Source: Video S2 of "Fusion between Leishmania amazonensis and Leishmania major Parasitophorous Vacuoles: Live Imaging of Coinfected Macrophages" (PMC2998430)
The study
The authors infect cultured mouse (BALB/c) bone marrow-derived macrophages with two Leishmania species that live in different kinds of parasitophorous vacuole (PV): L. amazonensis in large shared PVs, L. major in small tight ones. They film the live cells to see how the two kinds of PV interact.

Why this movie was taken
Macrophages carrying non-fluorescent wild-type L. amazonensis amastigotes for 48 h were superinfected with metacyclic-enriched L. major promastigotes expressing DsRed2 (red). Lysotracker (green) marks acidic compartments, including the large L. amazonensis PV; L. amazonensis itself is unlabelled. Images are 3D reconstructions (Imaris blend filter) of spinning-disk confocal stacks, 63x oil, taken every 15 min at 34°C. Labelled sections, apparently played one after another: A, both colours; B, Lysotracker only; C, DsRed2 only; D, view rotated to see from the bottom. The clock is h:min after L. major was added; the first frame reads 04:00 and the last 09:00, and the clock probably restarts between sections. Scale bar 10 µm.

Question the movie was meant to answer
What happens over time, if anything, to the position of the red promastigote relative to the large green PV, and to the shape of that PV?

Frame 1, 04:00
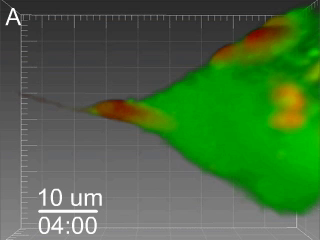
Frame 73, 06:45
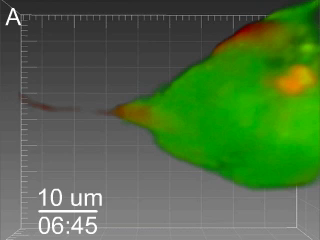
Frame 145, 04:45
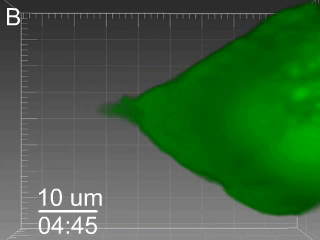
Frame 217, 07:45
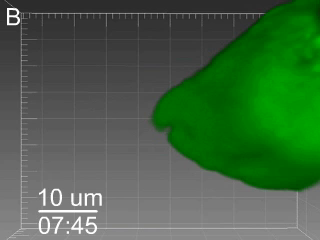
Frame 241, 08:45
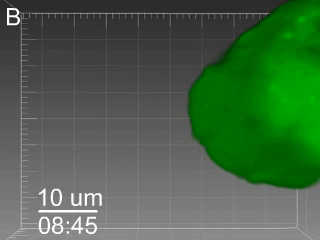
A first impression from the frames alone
The promastigote body enters the PV region in a burst, aflagellate end first, after hours of near-standstill. Seen: the body keeps its spindle form and edges inward only a few µm from 04:00 to 06:45. It then moves about 13 µm over the two intervals to 07:15, with the thread trailing, and the body bends as it goes. The PV tip hardly retreats during the second step. Established: promastigotes normally swim flagellum first. Inference: passive rounding or gradual fusion should not give this two-speed, reversed movement. A neck or small opening between compartments may suddenly have widened, host traction may have pulled the posterior end, or the parasite may have beaten in reverse.

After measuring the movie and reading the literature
Parasite, held for hours, slips backwards into vacuole
In the one event filmed, a Leishmania major parasite sits almost still at the pointed end of a large acidic vacuole for hours, then shifts about 13 micrometres inwards, tail end first, within half an hour, and the vacuole end rounds up afterwards.

What could not be tested comes first: this is one event in one cell, with no membrane marker, no fast imaging and no immotile control. What moved the parasite is unknown.

A macrophage holding L. amazonensis in a large acidic vacuole was given red L. major promastigotes. One lies at the vacuole's pointed end with its flagellum trailing outside. The first reader noticed that the body waits, then enters quickly, tail end first. That is correct.

In the red-only view the body's outer end advances 3.7 µm from 04:00 to 05:15, then shows no net movement until 06:45. It then shifts 5.1 and 8.1 µm in consecutive 15-minute intervals; no earlier step exceeds 1.4 µm. The underside view gives about 5.5 and 9.5 µm, so tilt is not the main cause. The vacuole's apex retreats about 2 µm in the first interval, not at all in the second, and about 11 µm over the next hour and a half. The body leaves first and the apex rounds up afterwards. The thread stays outside, bent and sometimes forked, and is a stub or gone by about 08:15-08:30. With one image per 15 minutes, "burst" means two large steps, not a velocity.

The interpretation is weaker. A second promastigote in the same vacuole region has centroid steps of 1.9-6.7 µm and end steps up to 12.4 µm, although the image edge cuts it in half of the frames. The jump thus needs no unusual speed. Nor does wait-then-go argue against fusion: the paper's Introduction cites phagosomes that touch these vacuoles for hours and fuse in minutes. Acid dye over the body's outer third nears the vacuole level by 05:00-05:15, but drops again at 05:45, and these are rendered values. I prefer a held flagellar end that was released (about even odds); a late fusion pore is the main rival. Reversed beating is possible, but the known base-to-tip beat rotates the cell. Host pulling is untested.

The source paper reports the core: posterior pole first, opposite to free swimming, about 80 minutes, motility marking completion, with Fig. 2A showing this event. Figs 3-5 do not show entry. Only the stall-and-slip time course and the apex's lag are unreported. Neither other movie contains an entry. Posterior-first uptake from outside is also on record. A sound but small addition to a published event.

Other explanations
1. Late opening or widening of a fusion pore at about 06:45-07:00 (about 30%). For: the authors read the event as PV fusion of about 80 min, and cite zymosan phagosomes that touch L. amazonensis PVs for hours and then fuse in minutes, so wait-then-go is expected of fusion itself. Against: only the weak, non-monotonic Lysotracker ratio.
2. Active backward propulsion by a reversed beat (about 10%). For: the thread bends and forks, so it is probably beating (inference). Against: the base-to-tip beat is described as rotating the cell. Wave direction untestable here.
3. Host pulling on the posterior end (about 8%). For: posterior first. Against: nothing direct; no host motor or cytoskeleton is labelled, so untested.
4. Artefact: tilt, rendering or identity swap (about 2%). Against: two opposite views agree, and the entering and roaming parasites are separate objects at 07:00 and 07:15. Residual: at 07:15 the body merges in projection with another parasite, and identity across a 15-min gap is inferred.

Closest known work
Nearest: PMC2998430 (opened), the same event, with direction, approximate duration and PV reshaping. Left as new: only the stall-and-slip time course and the later retraction of the apex, in one event. Its Introduction also cites zymosan phagosomes held against L. amazonensis PVs for hours before a fusion of minutes (its reference 19, not opened): same two-speed pattern, inert cargo.
PMC3279510 (opened, passages): homotypic L. amazonensis PV fusion and size recovery; no promastigote entry found.
PMC12233823 (opened, passages): summarises mixed reports of entry into the host cell by posterior, flagellar or both ends (Courret 2002, Forestier 2011; neither opened), and that beating is not required for phagocytosis; differs in being uptake from outside, not PV-to-PV transfer.
PMC7595685 (opened, passages): tip-to-base beat for forward swimming, base-to-tip beat that rotates the cell; free-swimming.
PMC4524717 (opened, passages): promastigotes in giant liposomes move the membrane and, rarely, the flagellar tip sticks to it; a possible analogue of the held end.
PMC9024700, PMC7297907, PMC3445913 (opened, passages): no matching report found. Searches found no speed trace of PV-to-PV entry.

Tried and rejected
Tilt or perspective as main cause: rejected, top and underside views give similar steps.
Identity swap with the roaming promastigote: unlikely, both separate at 07:00 and 07:15.
Drift: upper cluster stable.
PV retraction carrying the body in: rejected for the larger step, the apex is still; about 2 µm of the first step could be carried.
My first comparison ("roamer steps of 4-7 µm") was too selective: the five centroid steps are 1.9-6.7 µm, and the entering body's 8.1 µm end step fits only the roamer's end steps.
Flagellar length as an attachment check: inconclusive, the thread probably leaves the imaged volume before 07:00 and bends in depth.
Beat direction: not measurable at 15-min sampling.
Fusion time from Lysotracker: not established.

